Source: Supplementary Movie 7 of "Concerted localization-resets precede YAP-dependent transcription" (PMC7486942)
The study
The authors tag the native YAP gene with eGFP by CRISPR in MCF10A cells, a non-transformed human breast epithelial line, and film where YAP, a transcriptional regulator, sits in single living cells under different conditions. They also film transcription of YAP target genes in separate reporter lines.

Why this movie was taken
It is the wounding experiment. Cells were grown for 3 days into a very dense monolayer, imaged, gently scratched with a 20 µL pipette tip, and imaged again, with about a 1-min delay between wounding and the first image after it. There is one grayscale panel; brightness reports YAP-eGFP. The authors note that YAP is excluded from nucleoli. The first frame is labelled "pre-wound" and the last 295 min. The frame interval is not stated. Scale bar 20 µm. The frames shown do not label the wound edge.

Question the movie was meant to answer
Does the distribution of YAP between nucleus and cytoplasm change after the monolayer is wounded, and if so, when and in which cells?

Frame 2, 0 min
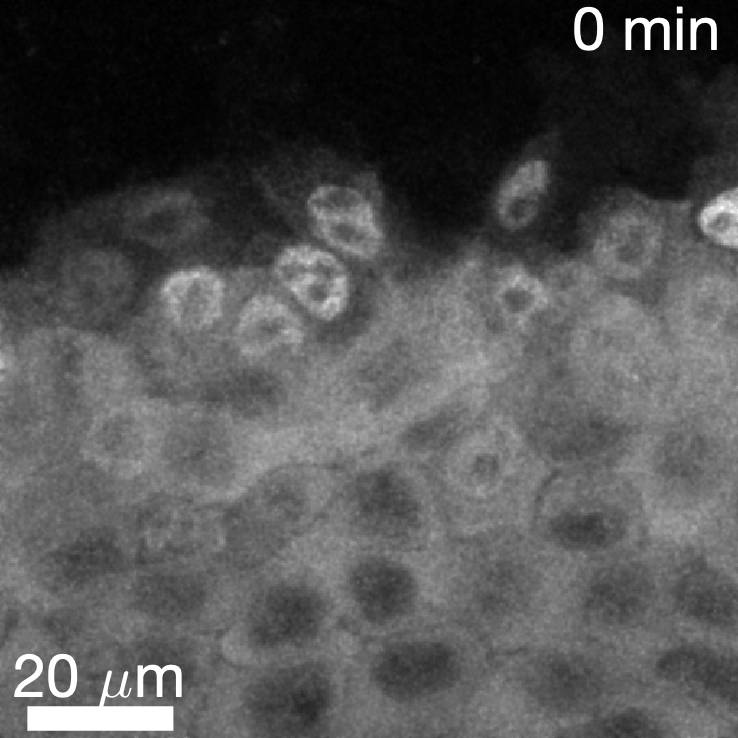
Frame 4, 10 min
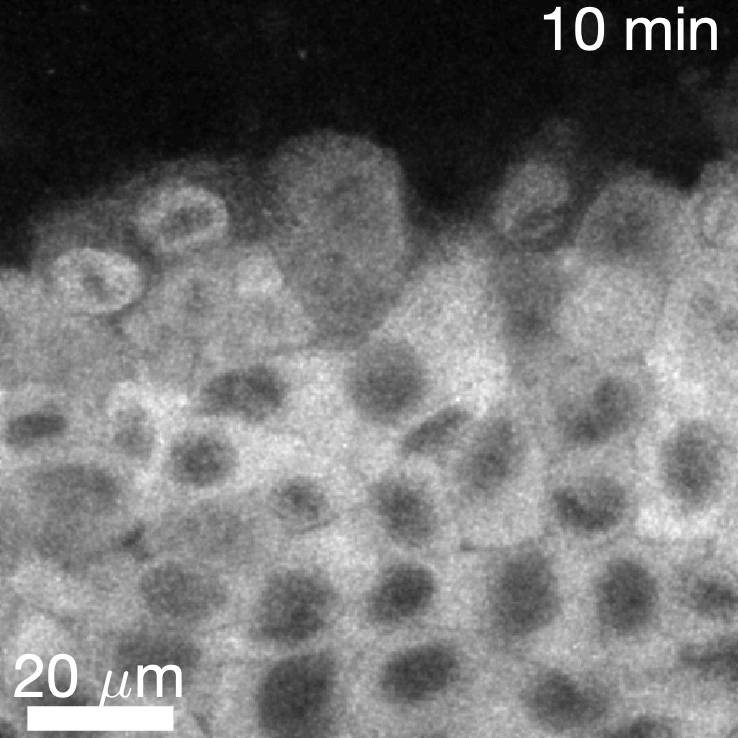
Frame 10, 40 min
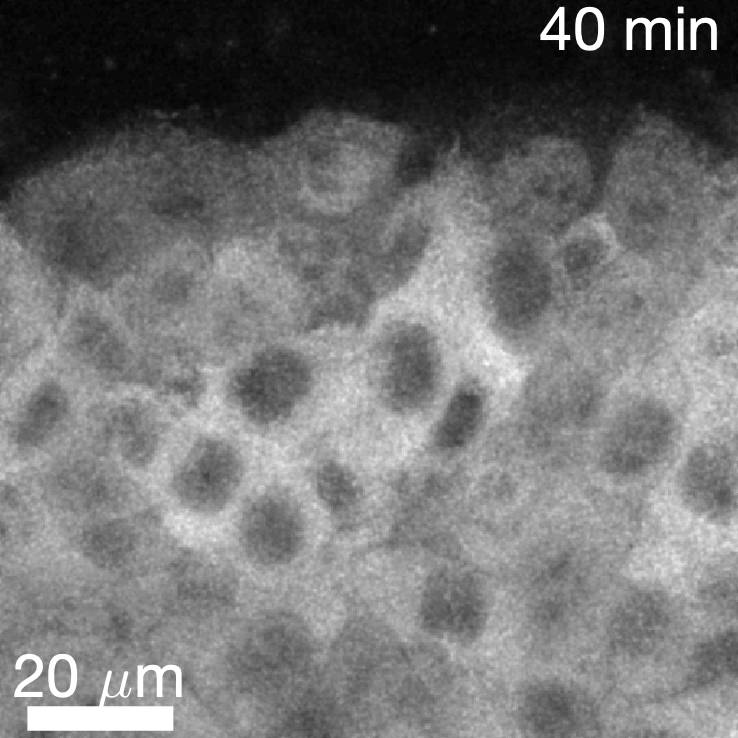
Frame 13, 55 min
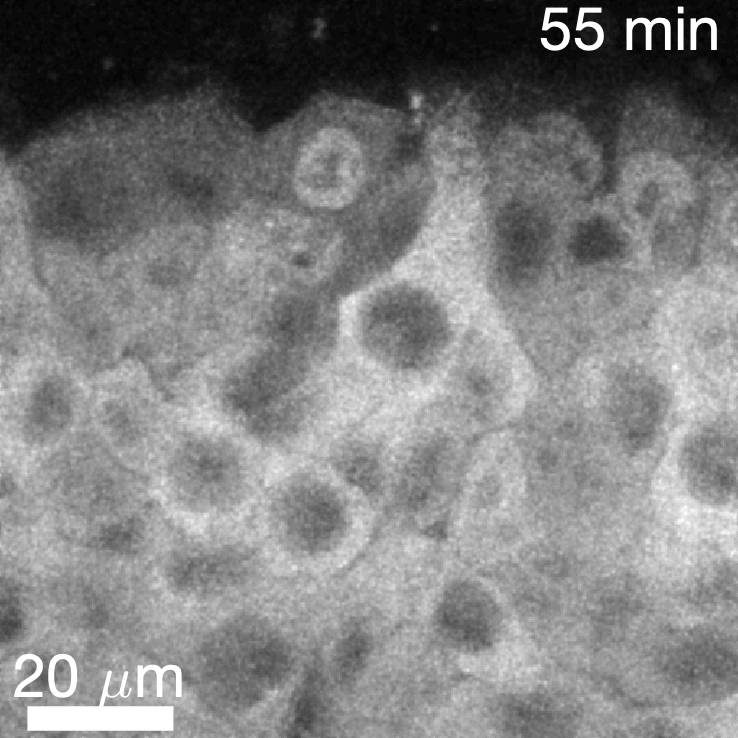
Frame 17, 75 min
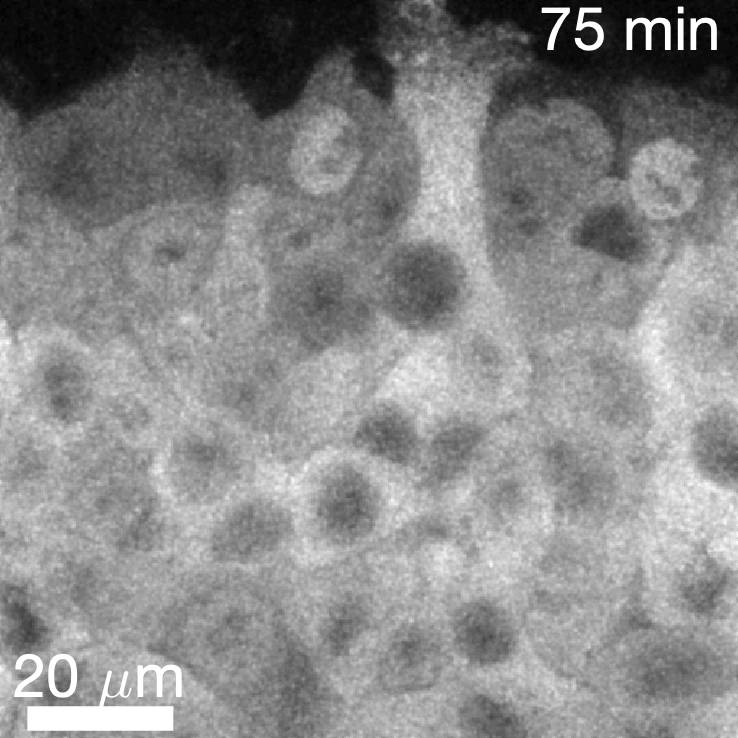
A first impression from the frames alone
Two separate phases of nuclear YAP after one wound, with an exit between them. Frames: at 0 min several edge nuclei are brighter than their cytoplasm, by 10-20 min most are even or dimmer, and from 40-115 min a second enrichment builds one cell at a time. In the central edge region, signal goes from nuclear to even to nuclear again. Established: density and LATS favour retention, and shuttling can be fast. Inference: a minute-scale shock (lost tension, osmotic change or leak) and a slower spreading or contact response may be separate inputs, with an active exit step, perhaps calcium-driven, between them. A single relief-of-density response would not predict the gap.

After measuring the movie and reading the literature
YAP enters, leaves, then re-enters wound-edge nuclei
After a cell sheet is scratched, YAP appears in some nuclei near the wound within minutes, leaves over about 20 minutes and returns in a few of them later; the authors report this sequence themselves, and only one of seven tracked nuclei shows all three steps without relying on the poor first image.

What cannot be tested comes first: no wound shown was imaged with calcium, treated with an inhibitor or compared with mock handling, so every cause below is inference.

The reader's description of the field is right. Just after the scratch several nuclei near the wound are brighter than their cytoplasm; they empty, and later some near-edge nuclei are bright again. I followed seven nuclei chosen for early brightness. Six of seven fall below their surroundings by 20 min. Three of seven, M, R2 and R3, clearly return, at about 33, 47 and 95 min on the movie clock. Two, L1 and L2, do not return by 120-140 min, L3 is borderline, and R1 only declines and was not followed beyond 50 min.

Whether the same cell shows both phases rests on less. M is a secure case: 1.90 and 1.41 at 0 and 5 min, 0.75 at 15 min, then 1.2-1.4. For R2 and R3 the early phase exists only in the first image after wounding, which is dim and at another focus, with the front band at less than half its next value. So the secure count is 1 of 7, with two supporting tracks. The ratios are also modest: a quarter of random edge spots exceed 1.19 at 0 min. Visible nuclear outlines with dark nucleoli, rather than the ratio alone, carry the claim.

Movie 8 shows that calcium release without a wound gives exit: ratios fell in 7 of 7 control nuclei, below 1 in 4, and those 4 came back. The paper's averages show delayed, smaller exit with Go6976 and none without LATS1/2. My five Go6976 nuclei rose at first, unlike those averages, so my fixed-position values are only a rough check. Scratched MCF10A raise calcium at the edge. A calcium-driven exit in the wound is plausible; two independent inputs are not shown, and one input with delayed feedback remains open.

The source already reports the whole sequence with this movie and Fig. 4a, and proposes calcium, deformation and density. Its reviewers discussed two waves and the unknown first trigger. By eye, the Fig. 4a panel labelled 200 min matches the movie at about 100 min, so the difference between my times and the stated ~3 h may partly be a labelling matter. What is left is small: in this movie the second entry is staggered and incomplete among the seven nuclei tracked.

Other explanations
1. Focus or thickness explains much of the 0 min enrichment. As sole cause about 10%; as a contributor likely. For: frame 2 loses 57% of front-band signal, and the R2 and R3 early phase exists only there. Against: M, L1 and L2 remain 1.41-1.63 at 5 min; L1/L2 nuclei then lose signal (153 to 88, 118 to 89) while the front band does not (1.29 to 1.71 million), though spreading also adds to that band.
2. Early and late bright nuclei are different cells. About 10%. M argues against it in 1 cell; in L1 and L2 only the early phase is present, so the two sets only partly overlap.
3. One mechanical input with delayed feedback, no calcium needed. About 20%. Not excluded.
4. Handling or medium-flow shock as a contributor to the first phase. About 15%, overlapping with the others. Interior nuclei also look less YAP-poor at 0 min than before the wound. No control exists.

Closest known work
PMC7486942 (source, opened): the nearest; same movie, same three steps, same proposed inputs. Left as new: only staggered, incomplete re-entry in a few cells.
PMC5982755 (opened, passages): scratched breast monolayers, MCF10A included, raise calcium within seconds, with edge persistence up to 50 min in cancer-cell work; no YAP data in the passages returned.
PMC10953556 (opened, passages): flow causes YAP entry then export over 24 h; no wound, no re-entry.
PMC8767199 (opening of abstract only): mitotic reset of YAP in mouse embryos; different trigger.
The source's ref. 7 (~30 min nuclear YAP at wound edges) was not opened.

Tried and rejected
Ratio alone as proof: rejected, because random edge spots often exceed 1.19. Interior segmentation finds only nuclei that stay dark. Front-band sum as strict conservation: cells spread into it, so it only argues against loss. Fixed seeds in Movie 8 do not follow movement. Registering Fig. 4a to the movie by computer was not possible because the figure is not in the sandbox, so the time mismatch is judged by eye. My first report said Go6976 nuclei never fell below start and that three tracks show both phases; both are narrowed here. Literature searches found only the source for this sequence.

